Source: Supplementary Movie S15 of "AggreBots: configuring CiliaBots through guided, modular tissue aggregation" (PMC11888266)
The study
The authors grow spheroids (CBBs) from human airway basal stem cells, place several together to aggregate, and mature them into tissues (AggreBots) meant to bear cilia on their outer surface. They combine spheroids from non-diseased donors (ND) with spheroids from primary ciliary dyskinesia cells (PCD; CCDC39 mutations, immotile cilia) and test how shape and placement affect motility.

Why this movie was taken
It is an example of a diamond-shaped hybrid of two ND and two PCD spheroids in the "chiral" arrangement; a "symmetric" arrangement was also tested. Mature tissues (21-28 days) were filmed unlabelled by transmitted light in flat-bottom wells, at 5 frames per second. Left: video alone. Right: same video with the computed "path-and-extent" overlay. The path is the centroid position over time; line segments from the centroid to the vertices are added every 30 s, green for ND and red for PCD regions. These colours are drawn by software, not fluorescence. No clock or scale bar is visible; playback speed is not stated.

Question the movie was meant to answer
Does this tissue change position or orientation over time, and if so, in what pattern?

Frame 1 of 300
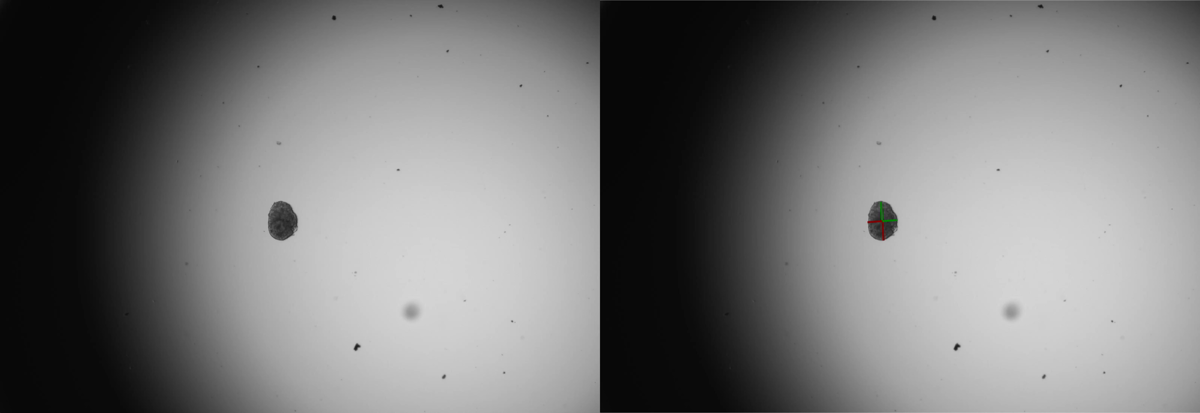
This living tissue is built from four fused airway spheroids, two ND and two PCD, and any propulsion should come from multiciliated cells facing outward into the medium. In airway epithelium, basal stem cells produce these multiciliated cells, whose dynein motors slide axonemal microtubules to bend each cilium and push fluid; on a free tissue, the reaction force moves the tissue itself. CCDC39 helps form the ruler that places inner dynein arms and nexin links along the axoneme, so its loss leaves the PCD regions ciliated but without effective thrust.

The experiment asks whether confining active cilia to one part of the surface steers the body. The overlay assigns ND to one end of the long axis and one adjacent flank, and PCD to the opposite end and flank. With no mirror symmetry about either axis, thrust will probably act off-centre and add torque to any translation, though ciliary alignment within the ND regions also matters.

At present the spheroids have merged into a compact, blunt oval with no deep clefts, so the diamond has largely rounded up. One flank carries a ragged fringe, possibly shed cells or mucus. Individual cilia are unresolved, and this single frame, with no path yet drawn, cannot show whether they are beating.

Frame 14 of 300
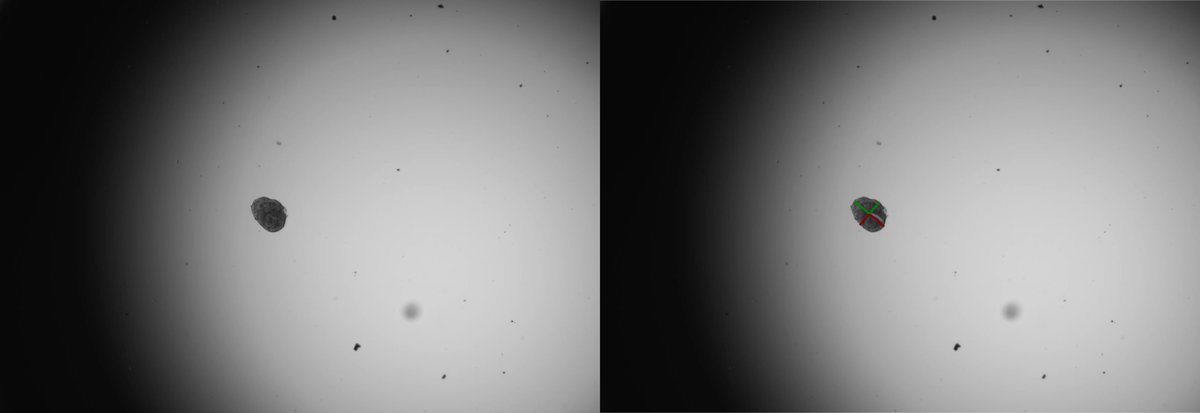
The tissue is now swimming: it moves forward with the ND end leading and, at the same time, turns counterclockwise by roughly 45 degrees. Its centroid shifts by about a third of a body length, and its heading bends the same way the body turns, so it is starting an arc rather than pivoting in place. The outline barely changes and the fringed flank rotates with it, which points to a nearly rigid body pushed from its surface, not to contraction or crawling.

It is already moving at close to full speed and turning rate in the first frames, so the drive was running before the recording began. Viscous drag should dominate at this scale, so sustained movement needs continuous force, most likely from beating ND cilia. If cilia on the ND flank sweep fluid rearward while the PCD flank adds drag but little thrust, the tissue should veer toward its PCD side, as it does here. That one-sided rowing model is a guess, since neither cilia nor flow is visible. The distinct specks stay put, which rules out stage drift, but they may rest on the floor, so a weak current in the medium could still contribute.

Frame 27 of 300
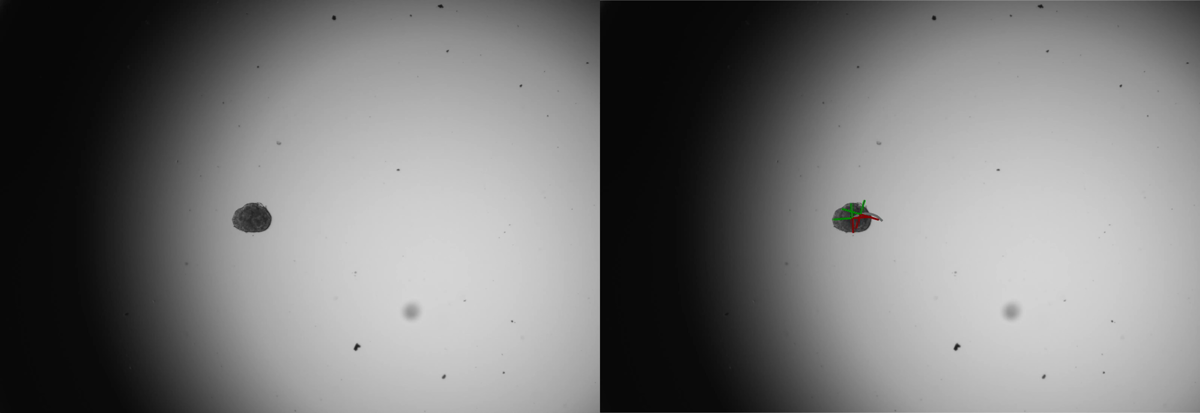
The tissue keeps swimming along the same arc, covering nearly half a body length while turning about another 45 degrees counterclockwise. Its turning rate matches the previous interval, while its translation is about a fifth faster, so thrust and torque appear fixed to the body without being perfectly constant. If they persist, the path should close into a tight loop roughly one body length across.

"ND end leading" now needs refining: the body advances obliquely, its travel direction angled about 35 degrees from the long axis toward the PCD flank. Active cilia on the ND flank may therefore push sideways as well as rearward, although body shape or wall drag could also cause the slip.

A tiny particle beside the PCD flank drifts along with the tissue, but more slowly. The moving body alone could drag it, so this is not proof of beating. A second, fainter particle more than five body lengths away also glides steadily, at roughly two-thirds of the tissue's speed, while the distinct specks hardly move. The specks therefore probably lie on the floor, and the medium above it is not completely still.

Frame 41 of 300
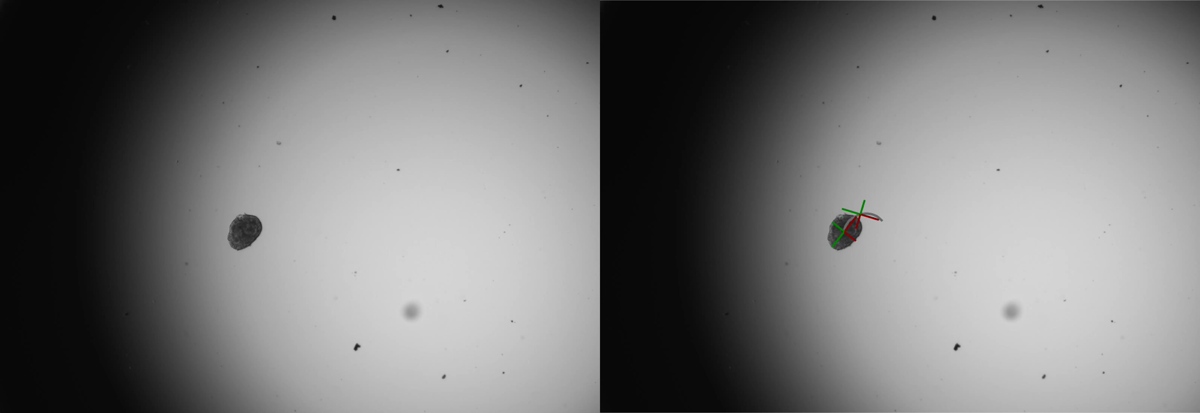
The tissue is still swimming on its counterclockwise arc, so thrust and torque appear to stay locked to its body. It turns by about another 50 degrees and moves roughly 0.4 body lengths, without stopping, translating somewhat more slowly than in the previous interval while turning as fast. Its travel direction swings round with the long axis and remains about 35 degrees from the ND end toward the PCD flank. A uniform current would keep pushing it the same way as it turned, so this coupling favours propulsion from its own surface, though a local swirl is not excluded.

Such coupling would fit ND cilia with stable beat directions, set by how their basal bodies are anchored, but neither cilia nor beating is visible. The tight-loop prediction still holds, though the loop has not closed. The ragged fringe turns with the ND flank, so it is attached there, perhaps as mucus or shedding cells. The particle beside the PCD flank is overtaken by the tissue edge and lost, so it adds no further evidence of flow.

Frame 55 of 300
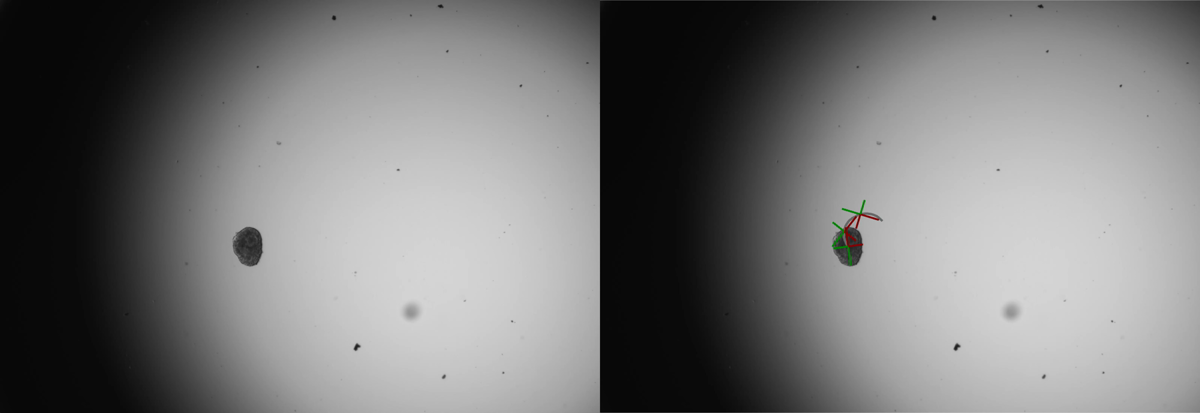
The tissue has now turned through about half a revolution and keeps circling: it advances close to 0.4 body lengths while rotating roughly another 45 degrees counterclockwise. Its present position lies about one body length from where the path began, as expected halfway round the predicted tight loop, though closure still has to be seen.

The overlay now holds two stored orientation markers. If these are 30 s apart, the tissue turns about 70 degrees between them, so a full rotation would take roughly two and a half minutes. Cilia beat many times per second in airway epithelium, so this slow, smooth turning probably averages very many strokes from many ND cells, leaving a small net torque.

The body still slips toward its PCD flank ahead of the ND end. That persistent offset fits an asymmetric force pattern built into the tissue, but genotype layout, ciliary alignment and body shape cannot be separated here.

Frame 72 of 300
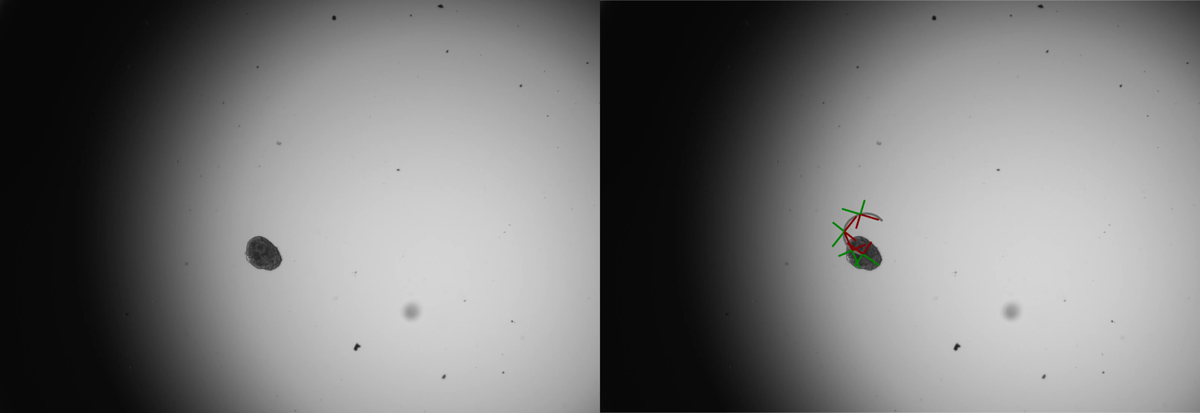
The tissue is now on the return half of its loop. It moves about another 0.4 body lengths while turning roughly 45 degrees counterclockwise, and its travel direction keeps its angle of about 35 degrees from the ND end toward the PCD flank. The distance to its starting point is shrinking slightly, much as expected about two-thirds of the way round a circle one body length wide. This supports the closing-loop prediction, though the loop remains open.

The tissue takes longer than before to cover a similar arc: translation and turning have both fallen by about 15% from their early values. It does not stall or reverse, and because both fall together the loop stays the same size. A modest shared drop could come from weaker ciliary beating or from more drag near the well floor.

The fringe still trails on the ND flank and the tissue keeps its tapered shape, again fitting a rigid body carrying its own off-centre thrust.

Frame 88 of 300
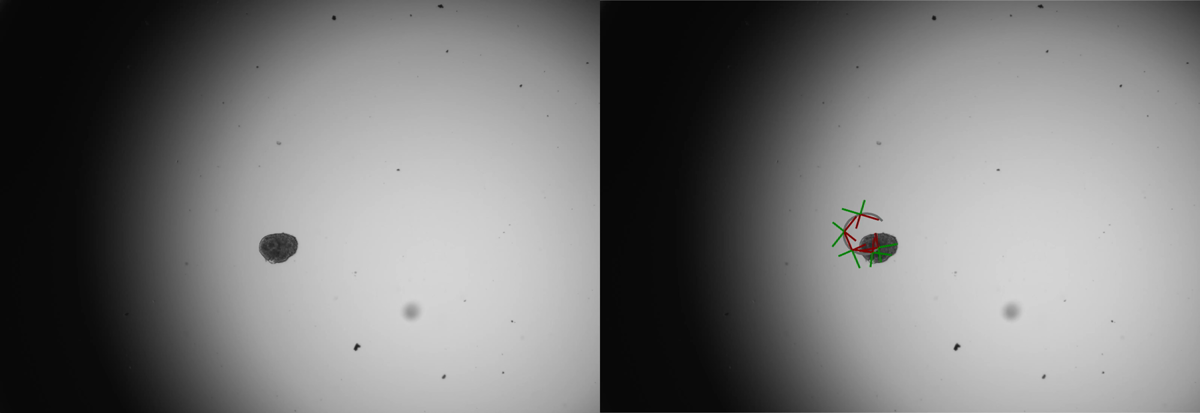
The tissue keeps swimming round its counterclockwise loop and is now about three-quarters of the way through it. It advances roughly 0.4 body lengths while turning another 45-50 degrees, and its path bends back so that it lies about 0.7 body lengths from its start, as expected on a circle about one body length across. The loop is still open.

Translation and rotation are still about a tenth slower than early in the movie, but both have begun to pick up from the dip of the last interval. Their similar decline and recovery keep the loop radius nearly constant, which fits a common change in ciliary output or in drag better than a change in force direction. The ND end still leads obliquely, with the slip toward the PCD flank steady at 35-40 degrees.

The rounded internal features turn with the outline and stay in view, so the tissue yaws in the plane of the well rather than rolling. Such stable posture probably helps keep the same ciliated faces steering it.

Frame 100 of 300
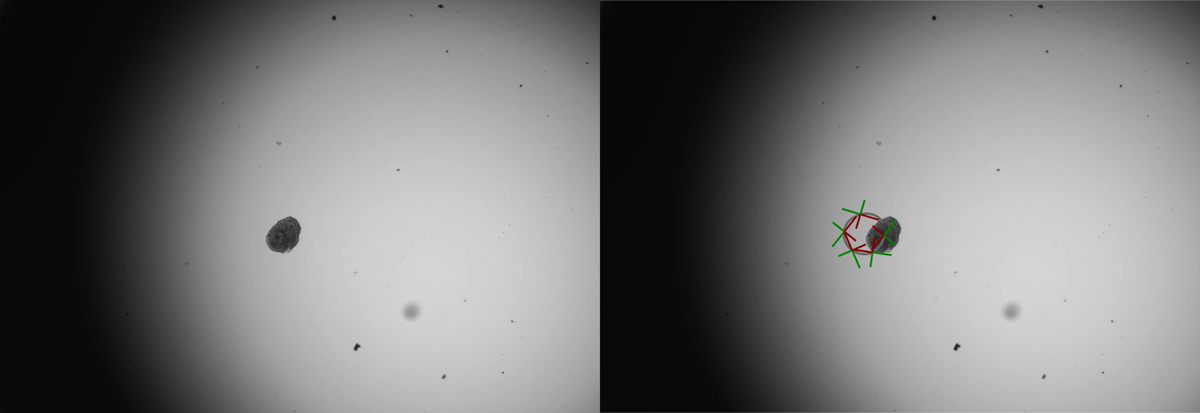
The tissue has almost completed its first loop. It advances about 0.35 body lengths while turning another 40 degrees or so counterclockwise, bringing its centroid back to within about 0.4 body lengths of the start. That strongly supports circling with a stable radius, though the path has not quite joined.

It covers this arc in less time than the last two, so its speed and turning rate are back near their early values. The earlier slowing was therefore a brief, reversible dip, and gives no sign of ciliary fatigue. Sustained motion needs sustained dynein-driven work, probably from ND cilia.

The ND end still leads, and the body still slips toward its PCD flank, which faces into the loop; the fringed ND flank stays outside. Because this arrangement has held through nearly every compass direction, a uniform current cannot explain it, and a body-fixed force asymmetry remains the likeliest source. Whether genotype layout or ciliary alignment sets that asymmetry is still unresolved.

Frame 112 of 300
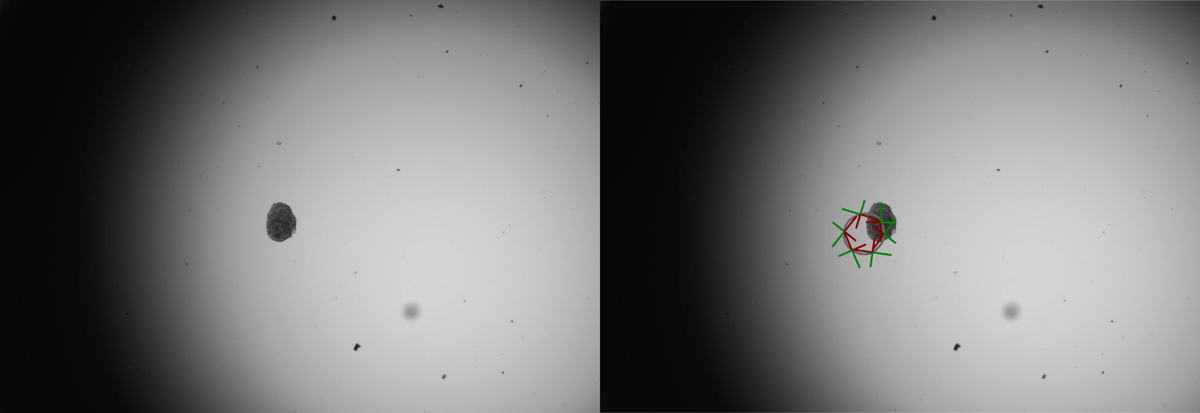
The tissue has now completed essentially one full loop. It moves about 0.3 body lengths while turning another 35-40 degrees counterclockwise, and its centroid comes back to within a tenth of a body length of its start. The summed turns are also close to 360 degrees, so position and heading recover together, confirming the closing-loop prediction. If the five stored markers are 30 s apart, this revolution took nearly three minutes, a little longer than I first estimated.

Such precise closure means the balance of thrust and torque was restored over the whole circuit, probably because very many ND cilia average out and keep stable beat directions. It also leaves little room for steady drift of the tissue across the well. The faint particle in the medium travelled more than two body lengths one way during the same lap, so the tissue is not simply being carried by the flow that moves it. That particle follows a gently curved line rather than a ring, which argues against a large rotating pocket of medium, though a small swirl around the tissue cannot be excluded. A second lap should retrace this circle if the force pattern persists.

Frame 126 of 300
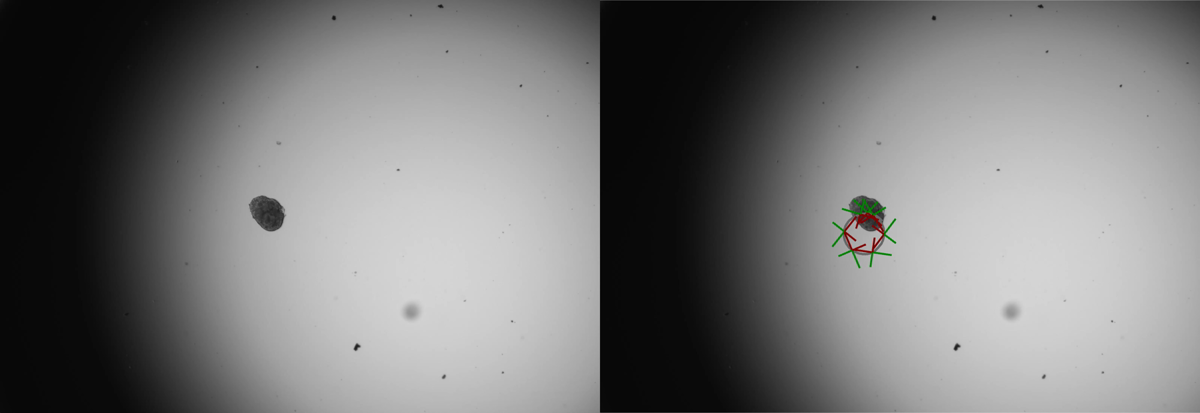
The tissue has begun a second lap and is retracing the first, so its balance of propulsive force and torque has survived a whole revolution almost unchanged. It moves about 0.4 body lengths while turning about another 45 degrees counterclockwise, and its centroid falls on the track already drawn. This stretch takes about as long as the matching start of lap one, which again argues against progressive ciliary fatigue.

The motion does not pause, and the travel direction turns with the body, staying about 35 degrees to the PCD side of the ND end. Such repeatability fits a beat pattern carried by the tissue: in other multiciliated epithelia, anchored basal bodies and cell polarity hold stroke direction for long periods, though neither is visible here. In other swimming spheroids grown from human airway cells, circling was also the most persistent way of moving (PMC10811512).

Retracing shows that the steering is stable, not that the ND-PCD layout causes it. Chance ciliary alignment or body shape could be just as constant, so comparison with symmetric or mirror-image tissues would be needed.

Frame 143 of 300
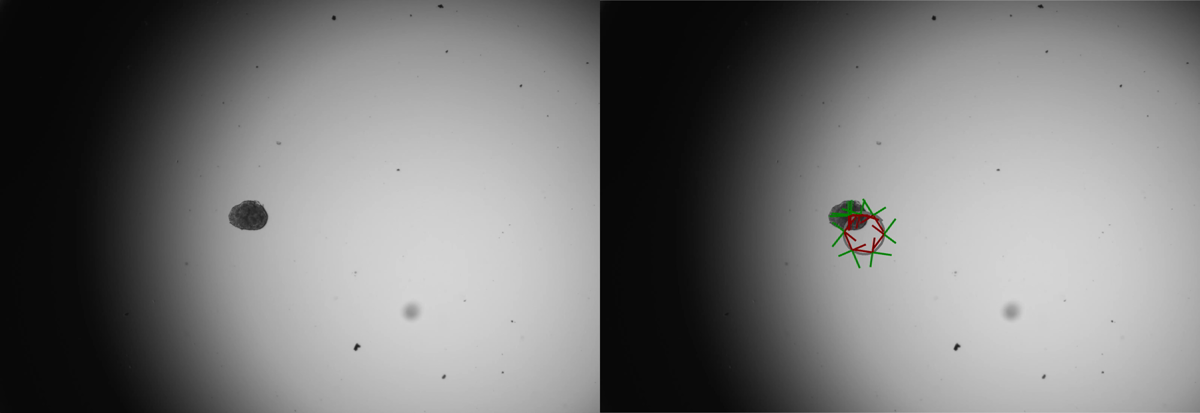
The tissue carries on into the second lap but now turns less for the distance it swims: it covers just under half a body length while turning about 45 degrees counterclockwise. Its ND end still leads obliquely, and its direction of travel lies about 35 degrees to the PCD side of the long axis. The fringed ND flank stays on the outside of the loop, so the direction of propulsion remains fixed relative to the body.

Translation continues at its previous speed while the turning rate falls by nearly a fifth, and the newest part of the track sits about a tenth of a body length outside the first circle. Unlike the dip in lap one, when both motions slowed together, this change affects turning alone. The balance between thrust and torque has therefore shifted slightly, perhaps through altered output from some ND cilia or drag near the well floor; an equal loss of all ciliary force would slow both motions without widening the loop.

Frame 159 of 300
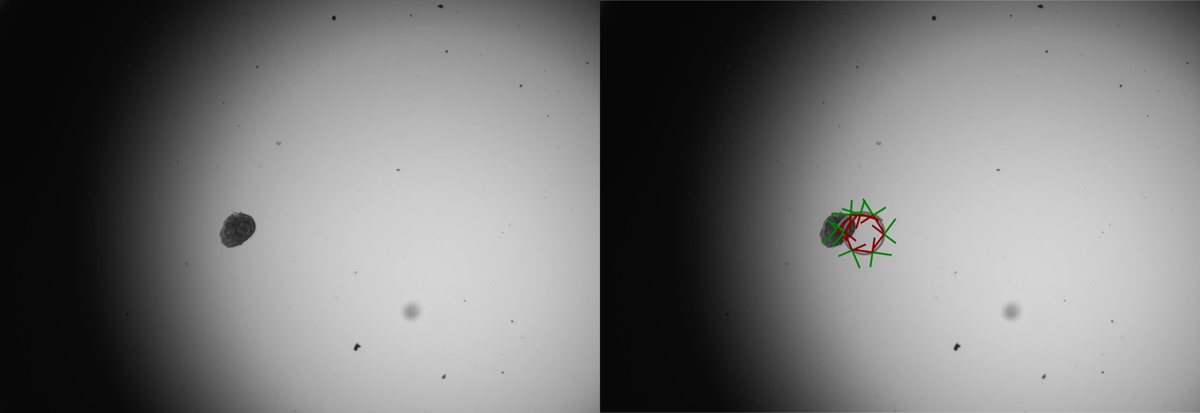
The tissue keeps swimming on its counterclockwise arc, but the second lap is now clearly leaving the first circle. It advances just under half a body length while turning about 45 degrees, and its centroid sits nearly 0.2 body lengths outside the earlier track, twice the offset of the last interval. At the matching stage of lap one the tissue had turned further, so its turning has lagged while its speed has held.

That pattern argues against general ciliary fatigue. It points to lower net torque for about the same thrust, perhaps because some ND cilia far from the centroid changed output, or because a slight tilt changed drag near the well floor. Neither can be seen. My earlier statement that lap two retraces lap one therefore held only for its beginning.

The ND end still leads. The slip toward the PCD flank is now about 30 degrees, a few degrees less than in lap one, so the propulsion direction has changed little.

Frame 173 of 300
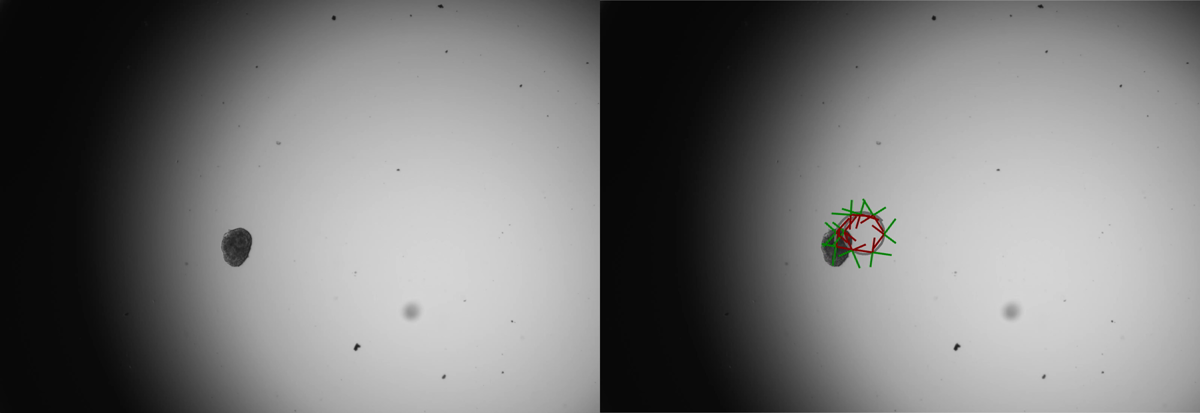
The tissue keeps swimming but steers more weakly, so its second lap is opening out. It covers a little over 0.4 body lengths while turning only about 35 degrees counterclockwise, against 45-50 for similar stretches of lap one, and its centroid now lies about a quarter of a body length outside the first track. Those values imply a local loop nearly 1.5 body lengths across.

A drift of the medium could displace the circle but should not slow the body's own rotation, so the lagging turn favours reduced net torque with nearly unchanged thrust. Some ND cilia on the outer flank may be beating less effectively, perhaps slowed by mucus, or drag against rotation may have risen near the floor; neither is visible.

The ND end still leads with about a 30-degree slip toward the PCD flank, and the rounded internal features stay in view, which argues against a marked roll having changed which cilia steer.

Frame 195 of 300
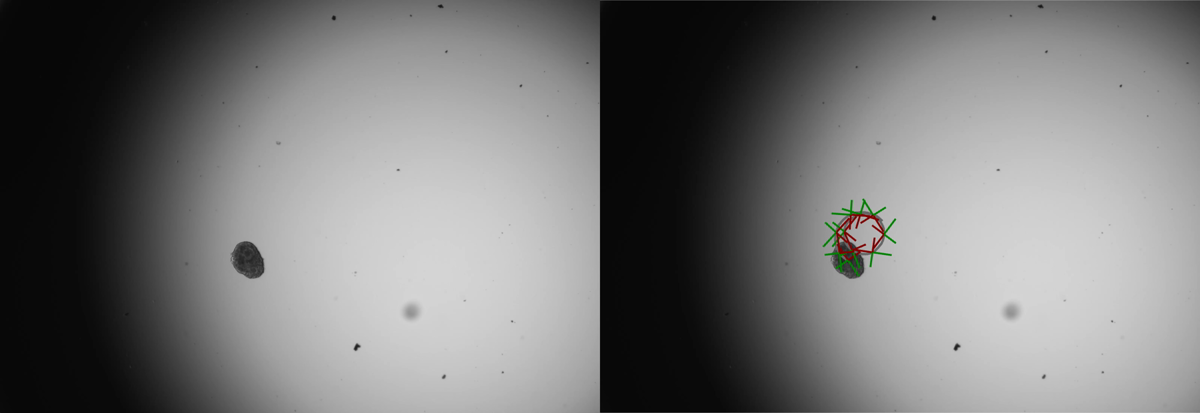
The tissue is still circling counterclockwise, but its drive is interrupted for the first time. It swims on at nearly its usual speed to about frame 178, stops moving and turning together for two frames, then resumes at only about two-thirds of its former speed. Over the whole interval it covers about 0.45 body lengths and turns roughly 45 degrees in half again as many frames as the previous one, so translation is down by about a third and rotation by about a fifth.

My argument against general ciliary fatigue, which relied on constant speed, is now weaker. The local loop is about 1.2 body lengths across and the outward offset from lap one no longer clearly grows, so a shared cause is likelier than further loss of torque alone: the ND cilia may be beating more weakly, or drag may have risen if the tissue met the well floor. An abrupt halt of both motions fits brief catching on the floor better than all the cilia stopping at once, though repeated frames could mimic it.

The ND end still leads, with about a 35-degree slip toward the PCD flank, so mainly the strength of the drive, not its direction, has changed.

